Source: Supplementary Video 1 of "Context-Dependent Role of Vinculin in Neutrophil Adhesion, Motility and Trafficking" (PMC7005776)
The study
The authors make mouse neutrophils in culture from conditionally immortalised (HoxB8) bone-marrow progenitors, knock out the cytoskeletal adaptor protein vinculin with CRISPR, and test what it does in β2 integrin-dependent adhesion, movement and recruitment.

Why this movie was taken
It is the flow-chamber assay, meant to mimic conditions inside a small blood vessel. A 1:1 mix of wild-type neutrophils (labelled with the dye CFSE, green) and vinculin-knockout neutrophils (unlabelled, grey) is perfused through a chamber coated with E-selectin, ICAM-1 and the chemokine CXCL1. Single panel, green fluorescence over transmitted light. CFSE only marks which cells are wild type; it does not report activity. Wall shear stress is 1 dyne/cm2 in the video legend (a figure legend says 2). The printed clock runs from 0 to 30 min; the methods give one image every 10 s. Scale bar 10 µm. Flow direction is not stated.

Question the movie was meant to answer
How do neutrophils with and without vinculin behave on this coated surface under fluid flow, and do the two groups differ?

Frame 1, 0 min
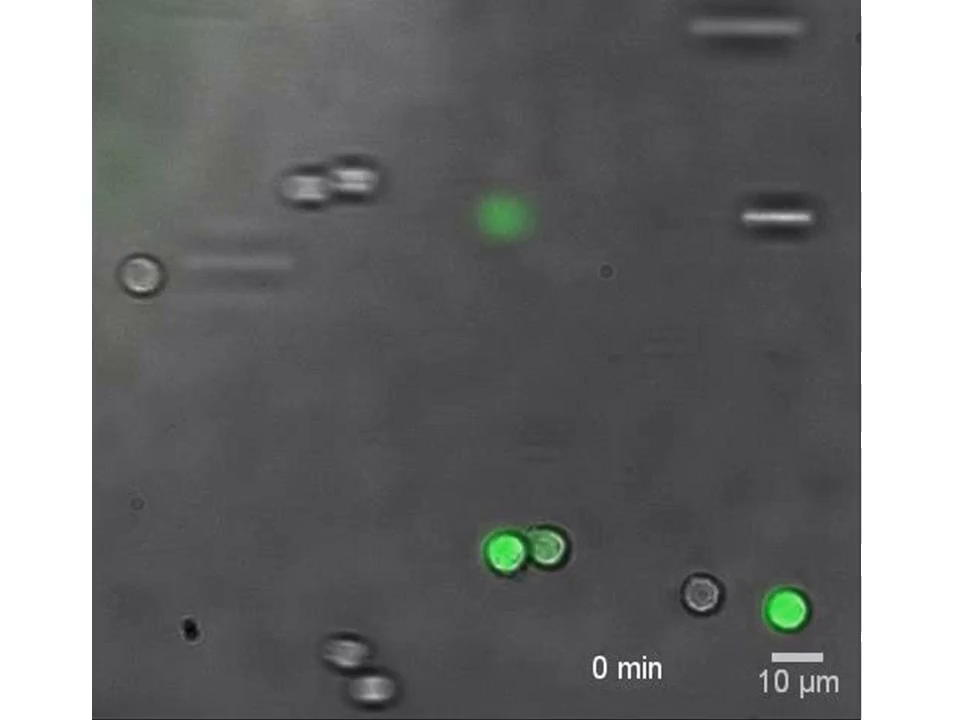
The system is a simplified inflamed venule in which neutrophils are captured from flow. In vivo and in similar chambers, E-selectin bonds form and break quickly, letting cells tether and roll. CXCL1 acting through CXCR2, together with selectin signalling, then switches β2 integrins (LFA-1 and Mac-1) to states that bind ICAM-1, so cells arrest, spread and crawl. Vinculin binds talin and actin and can reinforce integrin–cytoskeleton links under load. The mixed perfusion tests whether neutrophils need that reinforcement, with both genotypes facing the same coating and shear.

At time zero, recruitment has barely begun and most of the coated surface is bare. Several cells are still moving: they smear into parallel streaks along one axis, which gives the line of flow but not its direction. Shorter smears suggest slower cells, perhaps rolling near the wall. A few cells of both types are sharp and round, about 8 µm across, so they are probably tethered, rolling slowly or newly arrested, with no visible spreading or polarity. One weakly fluorescent cell touching a bright wild-type cell is of uncertain genotype, as are the streaked cells if the two channels were exposed in sequence. No genotype difference can be judged yet.

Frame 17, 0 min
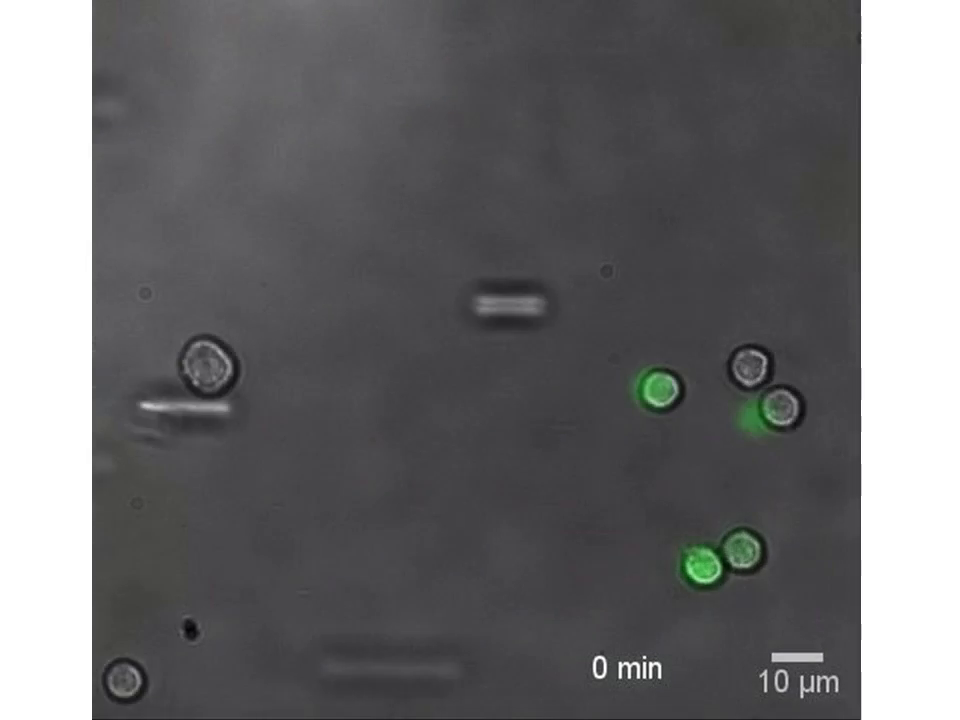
Neutrophils of both kinds are now rolling, not yet firmly adhering. The touching wild-type pair first held its place, then travelled about 40 µm, its cells exchanging front and rear positions as if the doublet tumbled, and has since almost stopped. A round unlabelled cell also advanced and slowed, while other early cells rolled out of view. Their shared direction sets the flow as left to right. The stop-and-go motion suits E-selectin bonds forming at the front and breaking at the rear, and the slowing could reflect early β2 integrin engagement with ICAM-1, but the cells remain round, with no visible spreading or polarity.

The weakly fluorescent partner kept its signal while moving, so it is probably a dimly labelled wild-type cell. One newly arrived grey cell has a displaced CFSE blur upstream; movement between exposures could explain this, so its genotype is uncertain. Capture continues, but with turnover and few cells there is no clear genotype difference.

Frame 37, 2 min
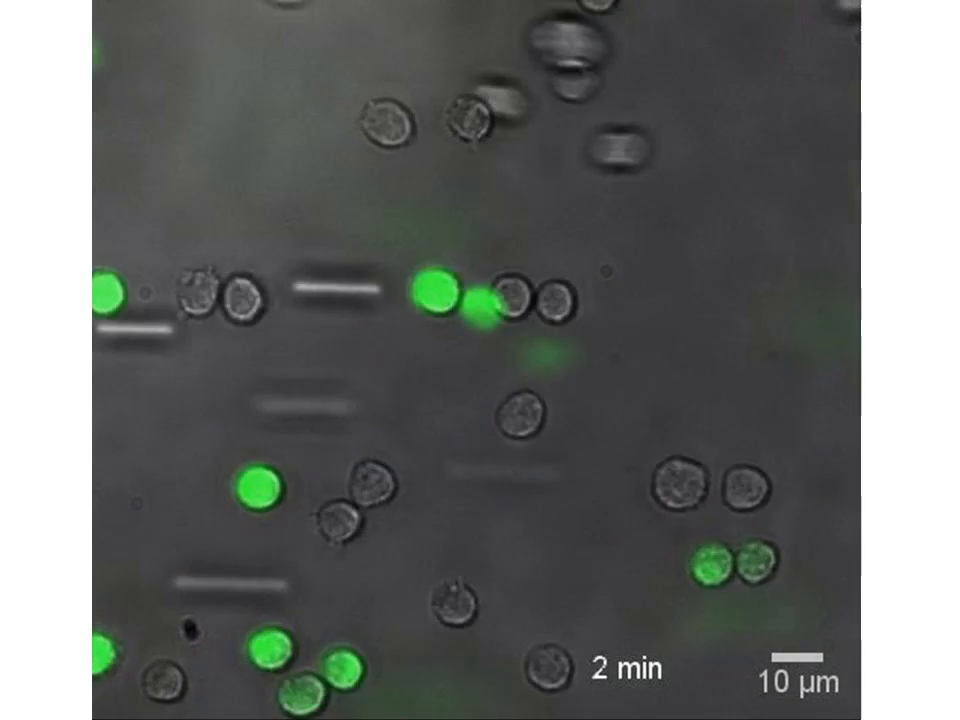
Neutrophil capture is now outpacing loss, and some cells are passing from rolling to near-arrest. The wild-type doublet has crept only about 2 µm, supporting the earlier view that it had almost stopped. Two newly captured wild-type cells advanced only about 10 µm, while a large unlabelled cell rolled over 100 µm and out of view.

Neither genotype behaves uniformly: a chain of three wild-type cells also rolled through, whereas the early unlabelled cell near the inlet side slowed almost to a halt. Another unlabelled cell paused, then rolled on, showing that an early stop can be reversible. Probably the stopped cells have had enough CXCL1 and selectin signalling for β2 integrins to hold ICAM-1, while the rollers still depend on E-selectin.

Some unlabelled cells have slightly angular or ragged edges, perhaps early ruffles or tethers, but none has clearly spread; bright CFSE hides comparable detail in wild-type cells. Displaced CFSE blurs leave some genotypes uncertain, so a difference in arrest remains unproven.

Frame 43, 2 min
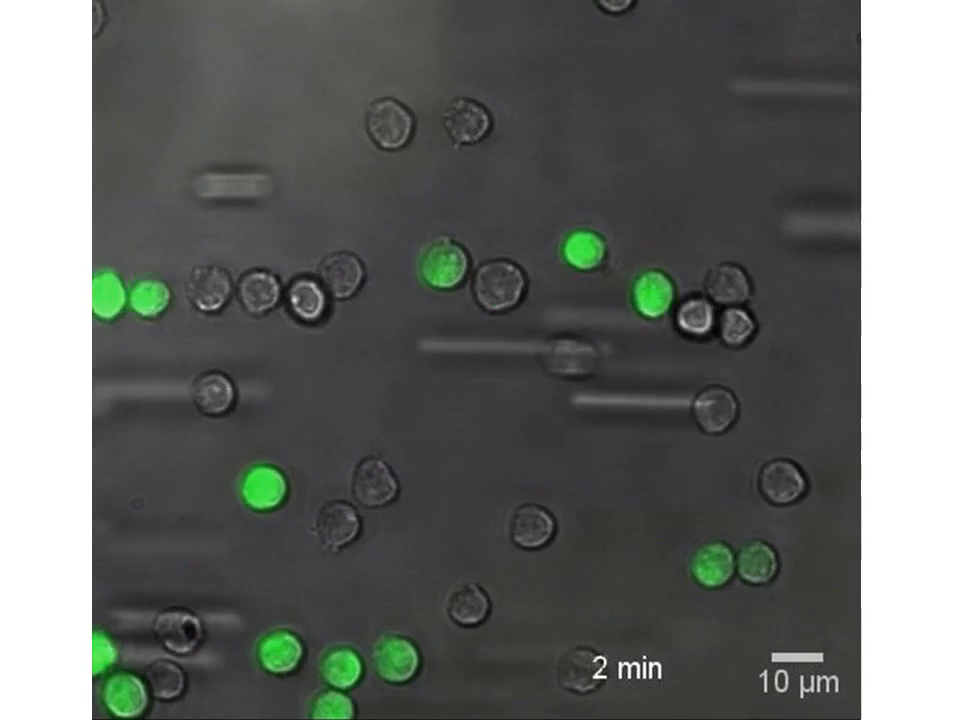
Firm arrest is now beginning to separate from rolling, and it occurs in both genotypes. The wild-type doublet has stopped, and unlabelled pairs upstream have also held within about 1 µm. New arrivals can stop quickly: a wild-type cell joined the lower group and an unlabelled cell settled mid-field, and each then barely moved. This fits CXCL1-driven β2 integrin binding to ICAM-1, so vinculin is probably not essential for initial arrest here.

Other cells still depend on weaker bonds. One unlabelled cell rolled nearly 40 µm without stopping, one of two neighbouring unlabelled cells was lost downstream, and a wild-type cell near the lower group crept about 6 µm before slowing.

Arriving cells are gathering beside held cells, perhaps through neutrophil–neutrophil tethering or slowed local flow. Small projections persist on some stationary unlabelled cells, but bodies remain round, without clear spreading or polarity. With genotypes of fast cells still uncertain, no robust difference is visible.

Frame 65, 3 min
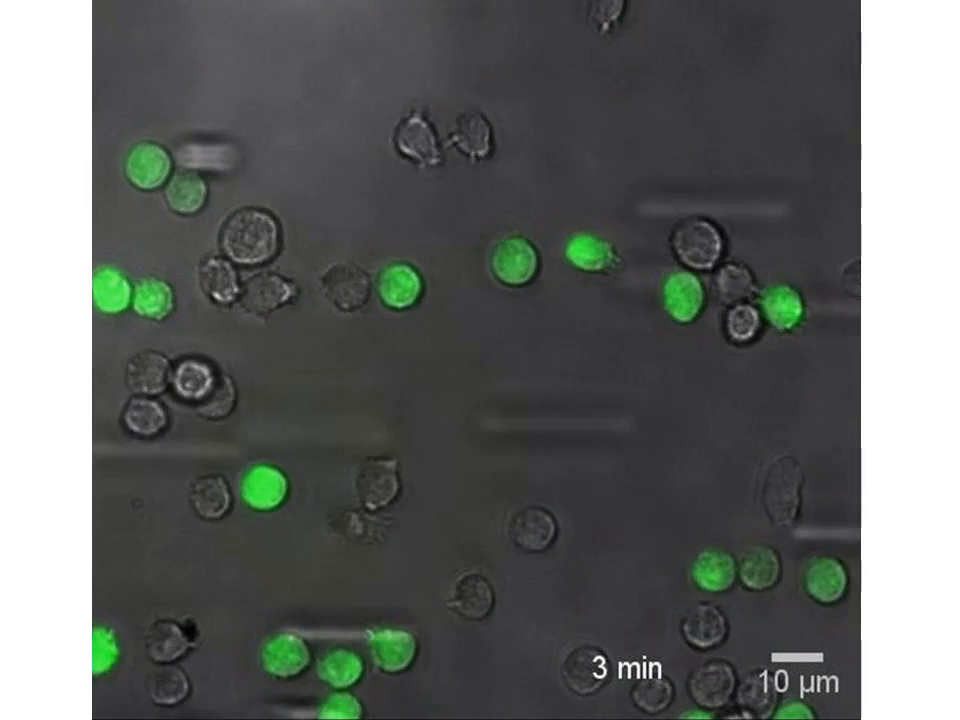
Arrested neutrophils are now beginning to spread and polarise, the step after β2 integrin arrest, when actin polymerisation driven by CXCL1 and integrin signalling probably pushes out protrusions. The upper unlabelled pair lost its round outline and sprouted projections while shifting about 3 and 6 µm downstream. Another unlabelled cell flattened into an elongated form about 13 µm long, lying across the flow. One wild-type cell tapered and put out ragged protrusions on its downstream side, moving only about 1 µm, so both genotypes can start this response.

Capture and rolling continue: a large unlabelled cell advanced nearly 40 µm in steps past held cells, while a new wild-type cell rolled, then stopped. The early wild-type doublet stayed put and round, so time on the surface alone does not set when spreading starts.

The shape change looks commoner in unlabelled cells, but CFSE masks thin edges. Their small shifts could be crawling or drag by flow; it is too early to link them to missing vinculin.

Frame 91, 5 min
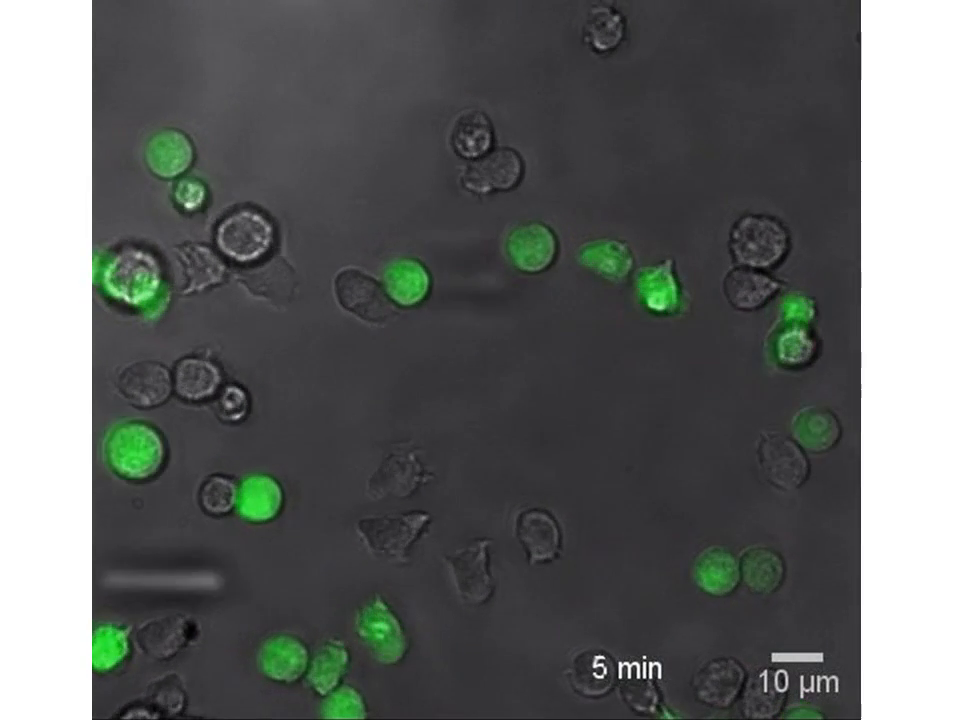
Arrested neutrophils of both genotypes are now spreading widely and beginning to crawl. Several mid-field unlabelled cells flattened into angular, low-contrast forms; one near the inlet side shifted about 4 µm upstream and another, near the outlet, about 5 µm across the flow. A wild-type cell left its group, moving about 4 µm mainly across the flow and slightly upstream as it lengthened and put out a spike. Flow drag cannot easily explain these directions; actin-driven protrusion on β2 integrin–ICAM-1 bonds is more likely. Vinculin is therefore probably not required to start spreading or crawling.

Adhesion remains reversible. A weakly labelled wild-type cell drew out a point, then rounded up, while an unlabelled cell that had seemed held in the left cluster disappeared, probably detaching. Others still roll: a dim wild-type cell crossed over 100 µm and is now beside a spread unlabelled cell.

An unlabelled cell landed on the wild-type pair at the inlet edge and stayed, supporting capture by neutrophils already held. Flattening looks more extensive in unlabelled cells, but CFSE still hides thin edges.

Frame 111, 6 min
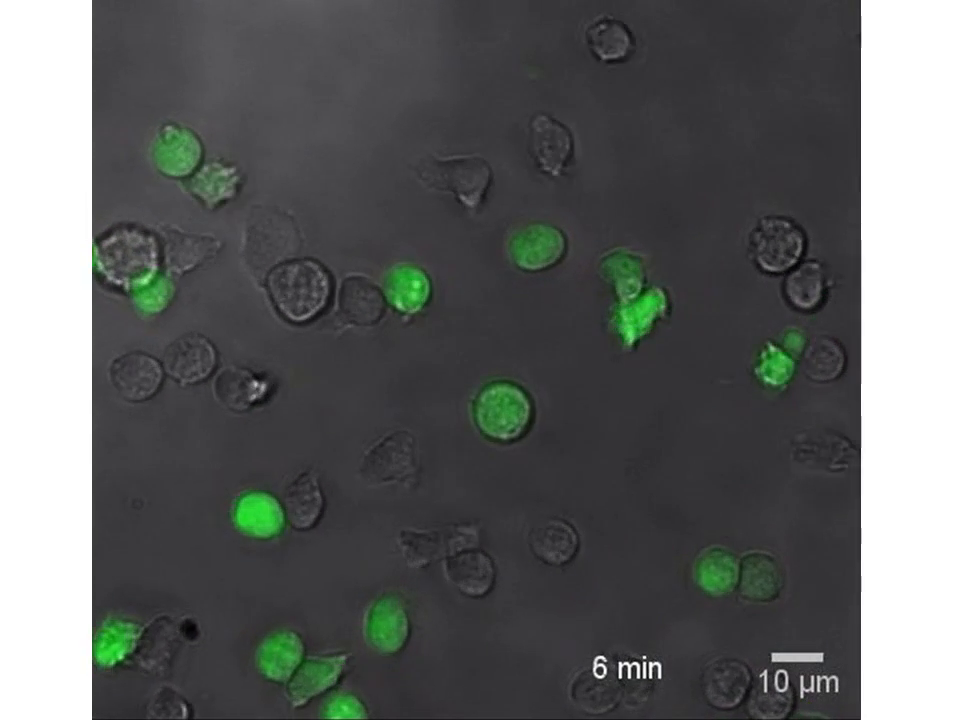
Adhesion is now dynamic in both genotypes, with cells spreading, crawling, rounding up and slipping. Wild-type cells visibly catch up in spreading: the smaller cell of the early upper pair becomes flat and jagged, one in the lower group stretches into an angular form, and a ragged one crawls about 7 µm across the flow and partly upstream. This weakens the impression that flattening is mainly an unlabelled-cell trait.

The upper unlabelled pair separates, one cell extending upstream while its partner releases and moves about 15 µm downstream, mostly late. Probably actin-driven protrusion and turnover of β2 integrin bonds underlie this, though drag may help the downstream cell. Two mid-field unlabelled cells round up again, so spreading is reversible.

Capture remains stepwise: a large wild-type cell rolls to a mixed pair, pauses, rolls on about 55 µm and then stays. The pair's unlabelled member swings over its stationary wild-type partner to the downstream side and flattens. The dim wild-type cell near the outlet has left. No consistent genotype difference is evident.

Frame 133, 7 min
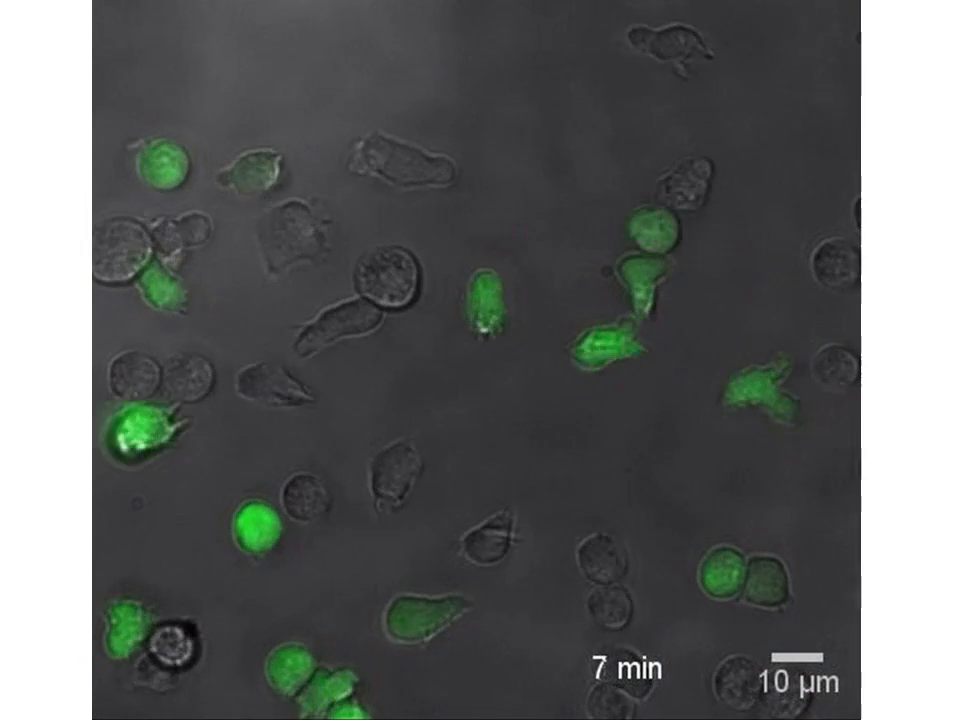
Arrested neutrophils are now becoming polarised crawlers, while flow still pulls weakly held cells along. The clearest migration is by an unlabelled cell that stretched to about 20 µm and moved steadily about 11 µm upstream. A bright wild-type cell crept about 8 µm across and against the flow, putting out spikes, then elongating while a strand still joined it to its neighbour. Probably both push with actin at the front and release β2 integrin–ICAM-1 bonds at the rear, so lack of vinculin does not prevent crawling against drag.

Flow displaced both genotypes too: one ragged unlabelled cell slid about 26 µm downstream, while a bright wild-type cell slipped about 12 µm, then held and elongated across the flow. The large wild-type cell said to stay rolled away, so its arrest was temporary. Another wild-type cell rolled about 20 µm and lodged against a spread one, again suggesting capture by held cells. Genotype differences remain unproven.

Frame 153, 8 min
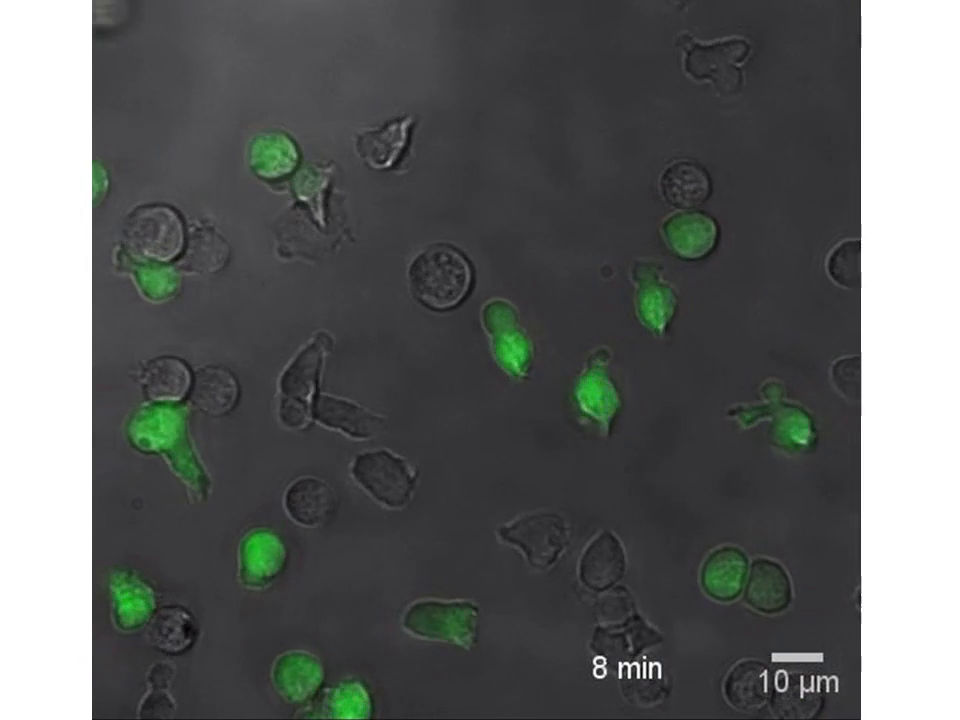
Neutrophils of both genotypes are now remodelling shape as they crawl, probably by strengthening one protrusion and withdrawing others. A three-lobed wild-type cell gathers most of its body into its downstream lobe, leaving two thin arms. Two other wild-type cells, one freed from its strand to a neighbour, elongate and move about 9 µm mainly across the flow. Crosswise crawling through Mac-1 has been reported in mouse venules, but this movie cannot identify the integrin.

Two unlabelled cells move in opposite senses until they touch: one travels about 12 µm across the flow and partly upstream, the other about 14 µm downstream. Crawling against drag therefore recurs without vinculin, although the earlier upstream crawler has contracted from about 20 to 11 µm and stalled.

Round cells remain easier to displace. A large unlabelled cell separates from its neighbour and shifts about 10 µm downstream; a wild-type cell holds, then rolls about 20 µm and lodges against a dim wild-type cell. No consistent genotype difference is visible.

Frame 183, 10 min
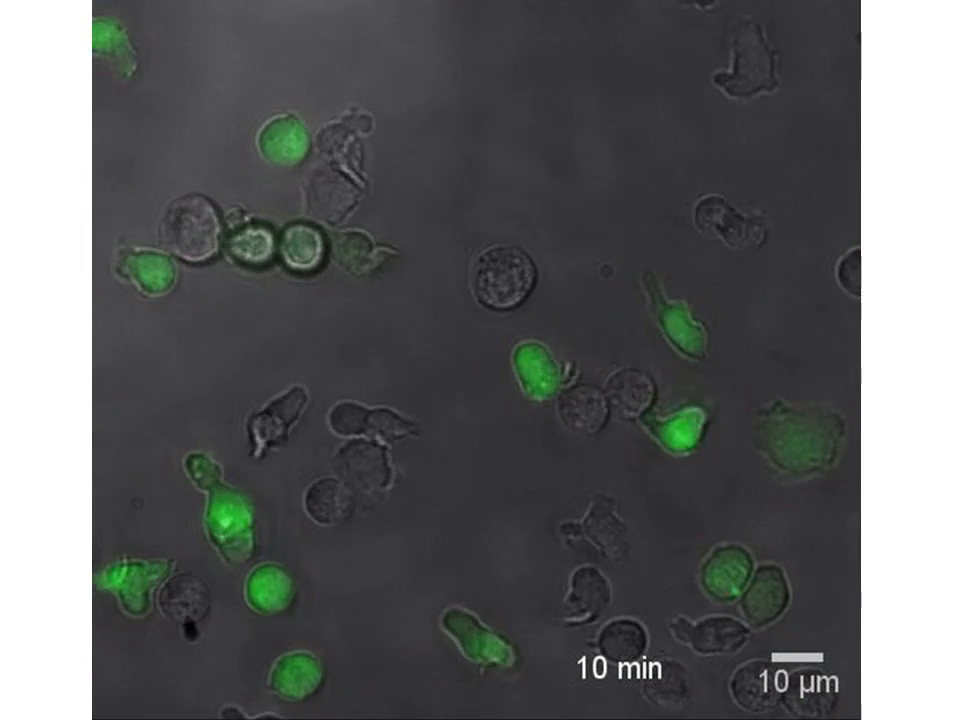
Neutrophils are now diverging into flattened, crawling and loosely held states. The three-lobed wild-type cell abandons its narrow form and spreads to about 17 µm across; its fainter CFSE probably reflects thinning. Actin protrusion around the whole edge, held by integrins, would explain this.

Migration continues in both genotypes: an unlabelled cell near the top crawls about 8 µm upstream, while a wild-type cell travels about 16 µm diagonally downstream, trailing a knob that is probably its uropod. Lack of vinculin still does not prevent movement against drag.

Cell contacts shape recruitment. An unlabelled pair detaches from that wild-type cell, and probably the same pair lodges between two wild-type crawlers about 75 µm downstream, coming into focus as it settles. A dim, probably wild-type doublet stops beside a large unlabelled cell but remains above focus, perhaps held mainly by neighbours.

Near the outlet, a round wild-type cell leaves while its unlabelled partner elongates and crawls. The large mid-field unlabelled cell creeps 12 µm downstream without spreading. No consistent genotype difference emerges.

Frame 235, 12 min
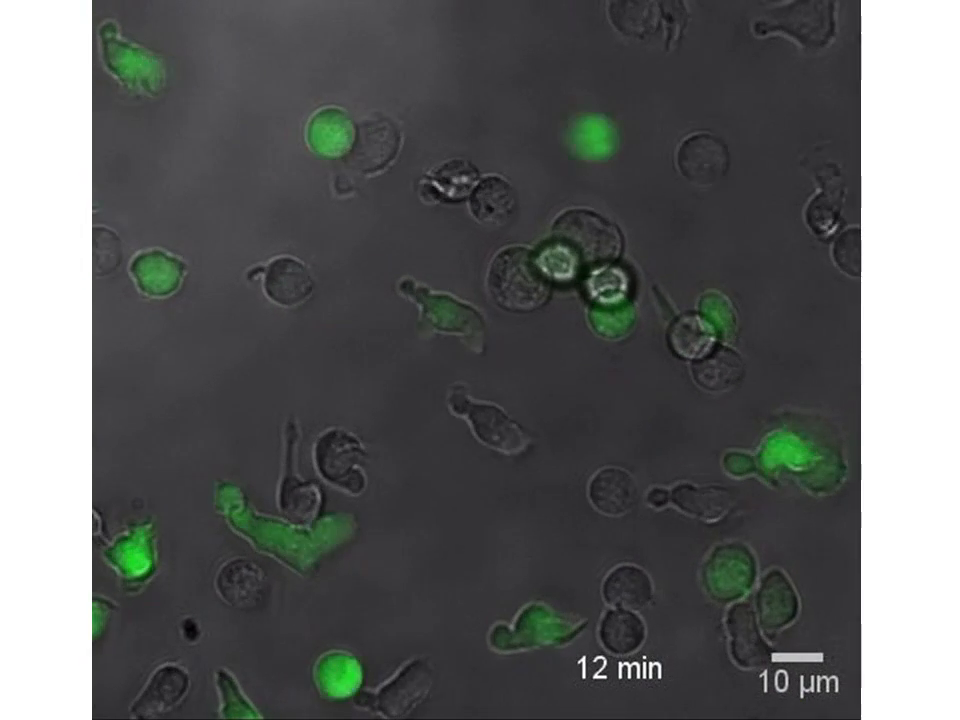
Neutrophils of both genotypes are now migrating mainly downstream with a clear front and rear. One unlabelled cell advances about 22 µm trailing a knob, probably its uropod; a ragged unlabelled cell elongates similarly and moves about 18 µm. A dim wild-type cell crawls about 21 µm diagonally, and a bright one about 20 µm until it overlaps the flattened wild-type cell. Their gradual movement suits actin-driven fronts and myosin-assisted rear release, with flow perhaps biasing direction. Thin rear tails persist on a wild-type and an unlabelled cell, so slow rear detachment is not specific to vinculin loss.

Attachment through neighbours proves precarious: within about half a minute the dim doublet and its large unlabelled companion break away and tumble, the doublet about 36 µm and the companion about 70 µm, before lodging against the large mid-field unlabelled cell. The doublet then shifts about 20 µm further over these two held cells. The unlabelled pair also left its lodging place, and one member now sits over the tailed wild-type crawler. Meanwhile, a lower-left wild-type cell extends to about 27 µm. No consistent genotype difference is evident.

